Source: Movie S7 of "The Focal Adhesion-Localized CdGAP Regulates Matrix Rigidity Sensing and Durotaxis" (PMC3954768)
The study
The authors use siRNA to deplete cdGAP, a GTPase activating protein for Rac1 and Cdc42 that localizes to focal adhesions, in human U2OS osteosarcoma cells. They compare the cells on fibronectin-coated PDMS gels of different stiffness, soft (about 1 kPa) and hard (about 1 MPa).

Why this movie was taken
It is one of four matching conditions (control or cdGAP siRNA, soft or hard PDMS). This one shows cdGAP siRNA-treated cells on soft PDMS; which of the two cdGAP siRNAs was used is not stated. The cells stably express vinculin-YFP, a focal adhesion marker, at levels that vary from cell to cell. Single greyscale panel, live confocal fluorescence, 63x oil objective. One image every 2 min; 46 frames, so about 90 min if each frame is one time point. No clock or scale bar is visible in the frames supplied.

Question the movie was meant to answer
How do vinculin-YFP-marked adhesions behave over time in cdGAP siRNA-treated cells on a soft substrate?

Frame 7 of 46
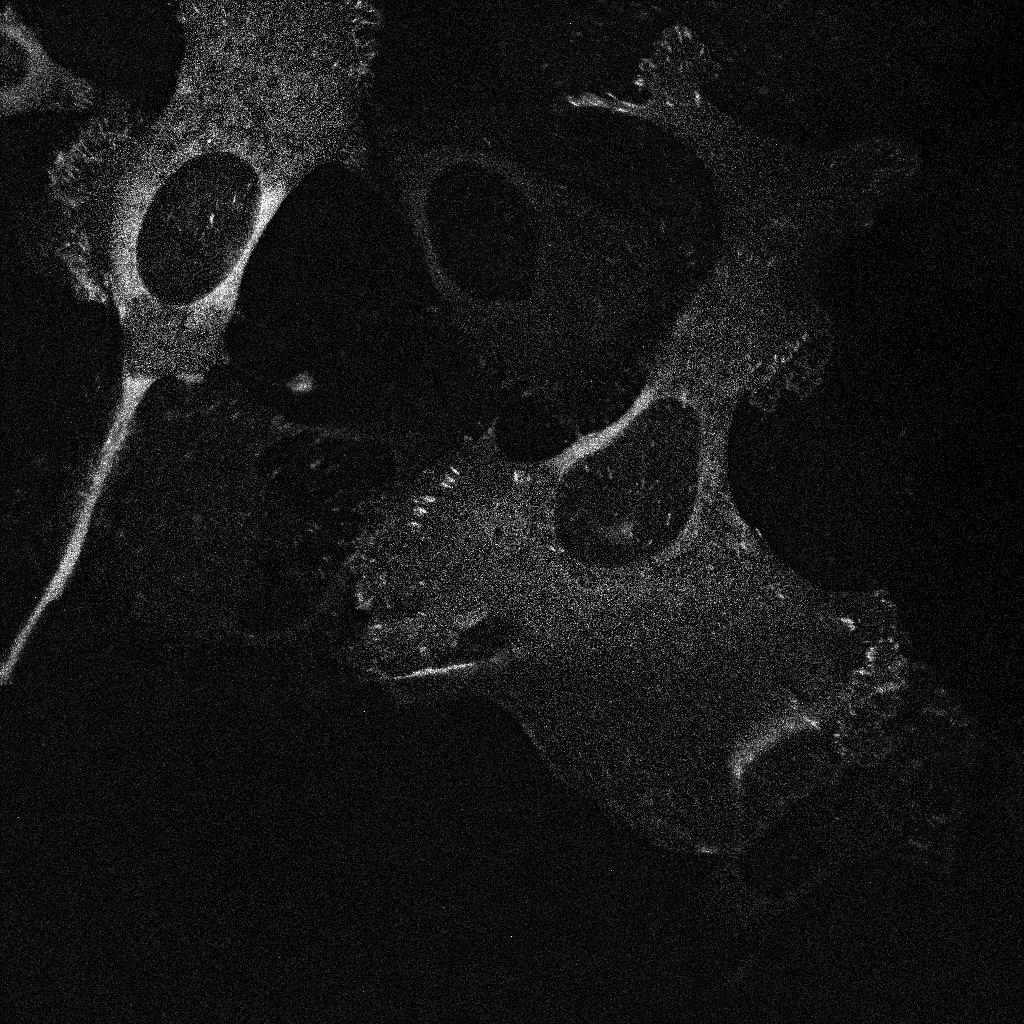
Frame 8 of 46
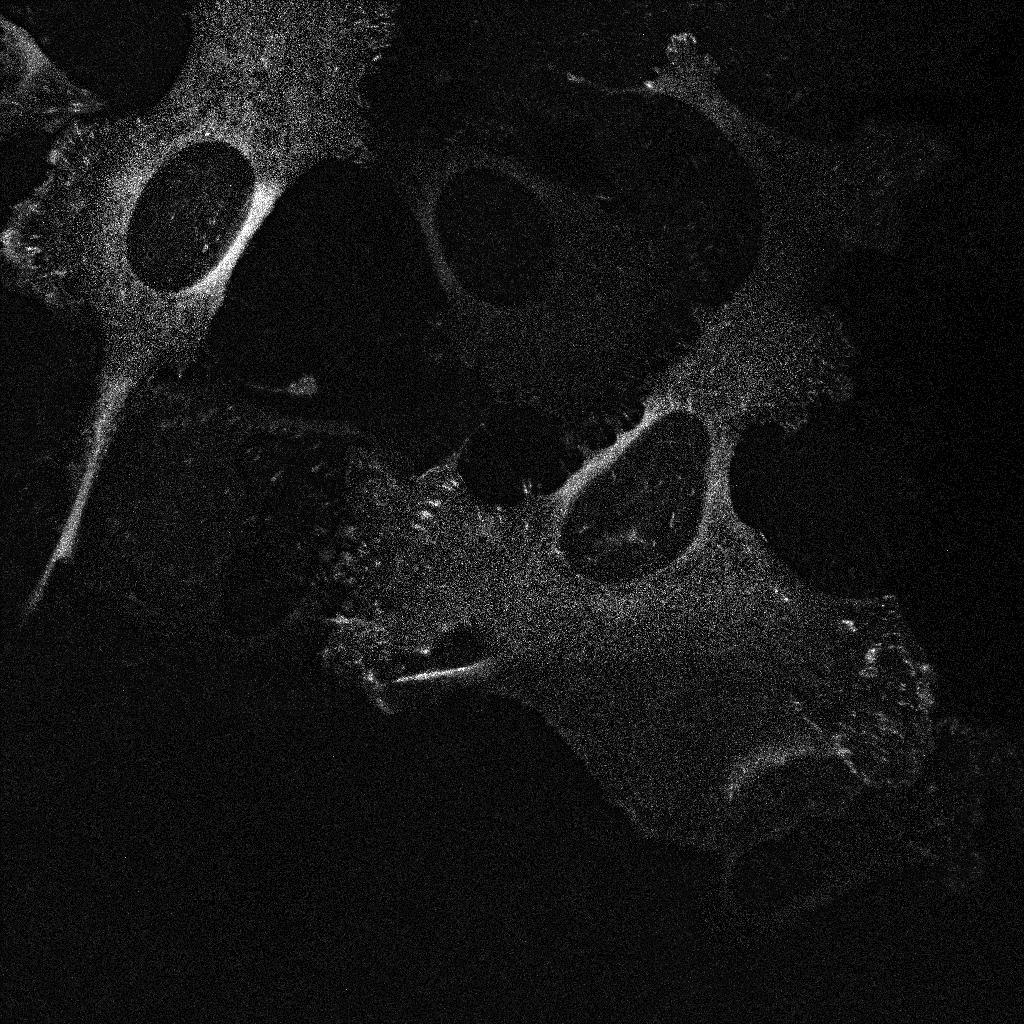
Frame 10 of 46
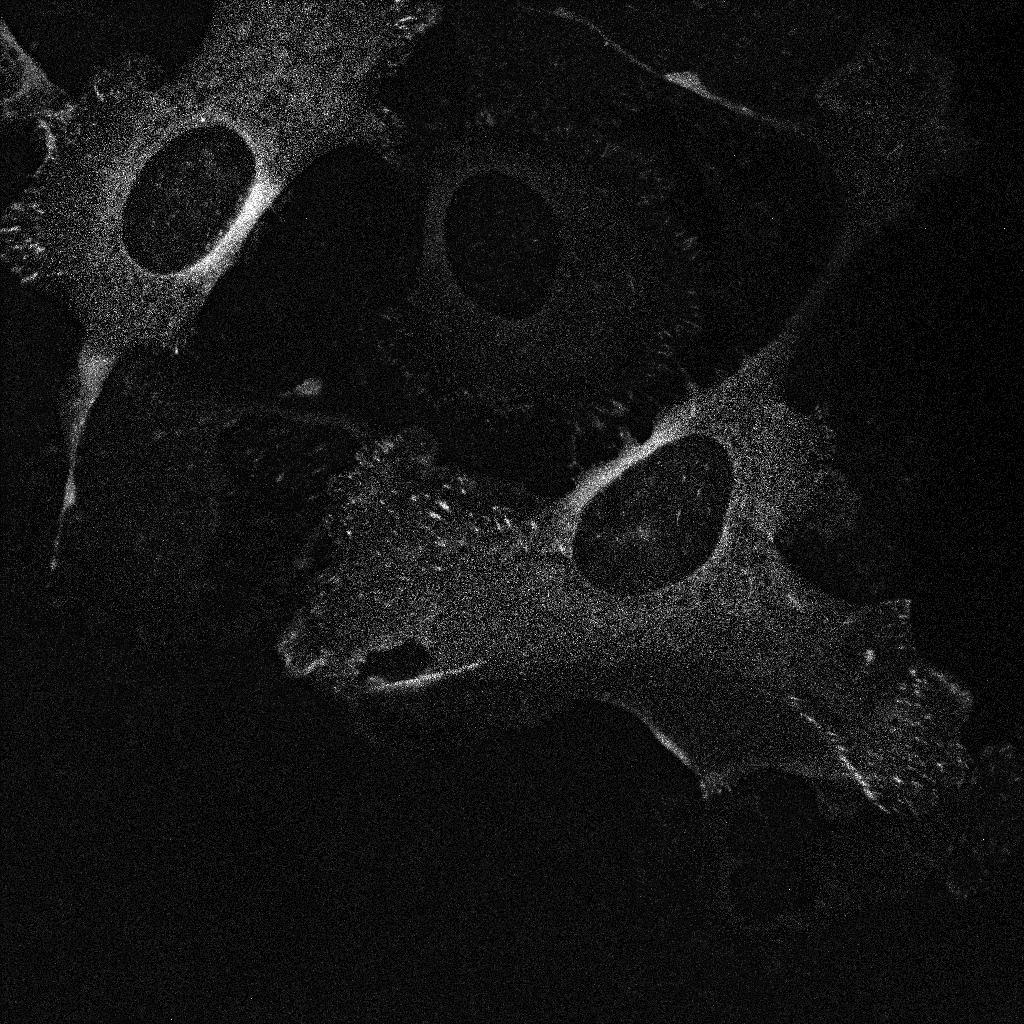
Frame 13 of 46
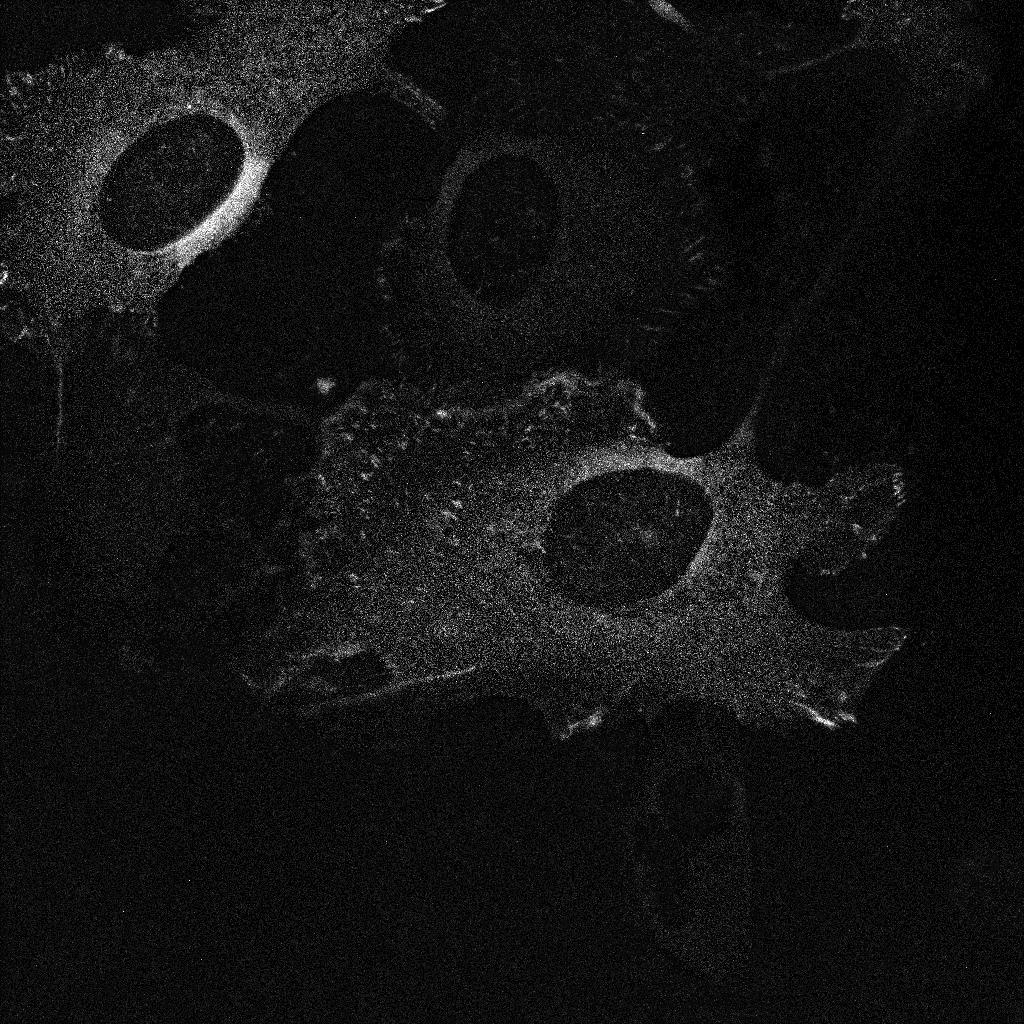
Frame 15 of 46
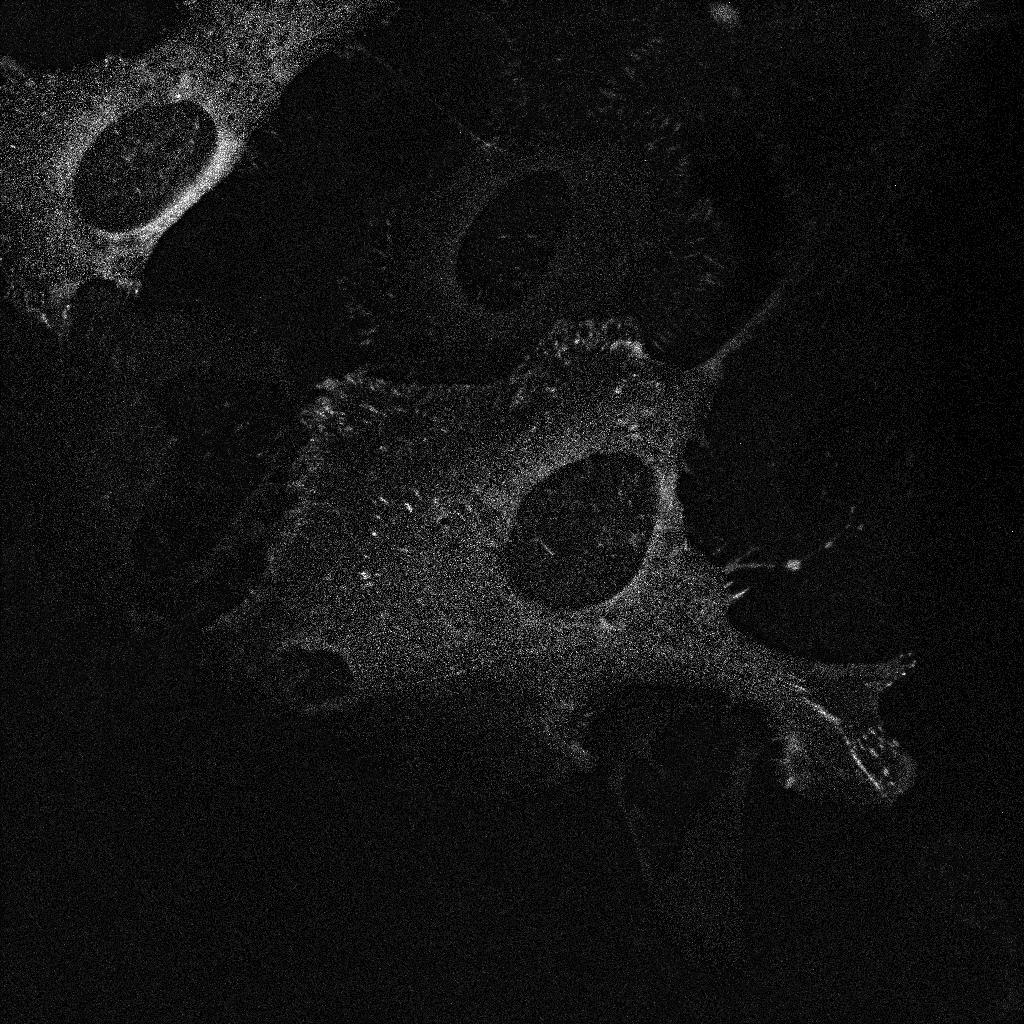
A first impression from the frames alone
Adhesions align, condense and brighten just before an edge lets go. At this corner many short adhesions align (frames 10-11), condense into a tight cluster of bright streaks (frame 12), and only a few remain once the corner draws in (frame 13). A second corner repeats the sequence: many packed adhesions in frames 31-37, a few bright parallel streaks in frame 38, and none by frame 39-40. Vinculin recruitment is usually linked to reinforcement, yet here peak brightness comes just before failure. Tension may load the last surviving contacts until they slip, or cdGAP loss may weaken a later stabilising step. Crowding of contacts by the shrinking edge could also raise brightness.

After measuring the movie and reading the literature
Cell's grip spots bunch up before letting go
At two corners of one cell, many small adhesion spots became a few brighter streaks within minutes of the corner detaching; edges that brightened in two control movies did not detach, so brightness alone does not mark an edge about to fail.

What is missing comes first. Individual adhesions cannot be followed across the two-minute step in which they condense, no control corner that detaches was found to compare, and no force was measured. Cause and any cdGAP effect are therefore untested.

What is seen is solid but small: 2 of 2 named corners, both in one cell. At the right corner a field of small adhesions becomes a tight handful of bright streaks in frame 12 and is nearly gone in frame 13. At the upper-left lobe the same occurs in frames 36-39. Objects fall from 29 to 4 and from 29 to 5, and signal per adhesion pixel rises from 48 to 77 (frames 10-12) and from 50 to 68. Alignment is measurable at the first corner only.

Does each doomed contact gain vinculin, or is the same vinculin packed tighter? The evidence is divided. At corner 2 the total falls before release, 102k, 81k, 67k. At corner 1 a fixed box is flat over the condensing step (118k, 118k), but a tighter region rises, 53k, 92k, 116k, partly through the bright diagonal line. Before an earlier collapse of that corner the total also rose, 91k to 111k. Overlays place the streaks inward of the former array, as a sweep plus loss of outer contacts would.

Brightness alone does not announce failure. In control cells on hard gel an edge brightened, first with a real rise in total (173k to 221k), and later faded without letting go. In control cells on soft gel another grew denser, 72 to 96, while its total fell, and it held. That is 2 of 2 control regions brightening with no release. The first result speaks against packing as a universal explanation; both speak against brightness as a sign of imminent slip. In the knockdown cell on hard gel adhesions bunch before a tail forms, with little brightening.

My reading, at about 60%, is that contraction packs the adhesions and strips outer ones before the corner slips, with recruitment under load as a real rival at about 25%. The first reader's refuting condition of flat or falling totals is met at one corner and ambiguous at the other; the condition of brightening without release is met.

The paper reports short adhesion lifetimes and fast retraction after knockdown, which fits quick release, but I found no trace of intensity up to release; Figure 1 was not opened as an image. Sliding of adhesions is stated in print, and vinculin tension and adhesion size are only loosely coupled. This looks like an ordinary rear-release event of modest interest.

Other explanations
1) Load-driven vinculin recruitment to contacts that then slip: about 25% as the main cause. For: growth and alignment at corner 1 from frame 10 to 11 and the three rising totals listed above; faint neighbouring adhesions shifted about 3-5 px between frames 37 and 38 and back after release, a hint of gel pull and recoil (few points, another cell). Against: totals fall before release at corner 2; the S6 edge with the clearest gain did not release. Force untested.
2) cdGAP loss weakens a later stabilising step: about 5%. Knockdown adhesions are shorter-lived in the paper and the two brightened control edges held, which is compatible; but 0 matched detaching control corners, one knockdown cell. Untested.
3) Focus, thickening or display saturation: about 10%. Cytoplasm brightens where the cell narrows and this is one confocal plane; streaks stay sharp and local background was subtracted, but object sums near an edge depend on that background.

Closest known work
Nearest opened: PMC3954768 (source). Same cells and movie; reports shorter adhesion lifetimes and faster protrusion and retraction, not intensity before release. Left as new: only the description of condensation before release at 2 corners of 1 cell.
PMC4491829 (passages opened): vinculin tension and adhesion area have a context-dependent relation, negative for small and large adhesions. Differs: no corner collapse in the passages read.
PMC6639384 (passages opened): says focal adhesions slide in migrating and stationary cells. Differs: photobleaching, not release.
PMC3272802 (passages opened, a check, review): turnover predominates at the rear. Differs: nothing on brightening.
Recalled only, not readable (ids tried from memory): Ballestrem 2001 (sliding rear adhesions) and Grashoff 2010 (low vinculin tension in sliding or disassembling adhesions). Leads, not tests; the 'known kind' rating leans on these plus the sliding statement in PMC6639384.

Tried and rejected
Splicing, drift and bleaching as causes: rejected. Tracking adhesions from frame 11 to 12: not possible. Checks gave no output and were replaced by checks. Object counts in controls are noisy and not used as evidence: S6 goes 13, 12, 16, 15, 11, 9, 13, 6, 9, 8 over frames 4-13 at threshold 25; S5 varies 3-10. The S5 rise starts from its lowest density (72; earlier frames 75-79). S8 box includes bright cytoplasm and edge, so its sums (61k/141k/116k, frames 27-29) are weak. Debris dots as a recoil gauge: inconclusive. Ten searches returned no open paper plotting vinculin to edge release.

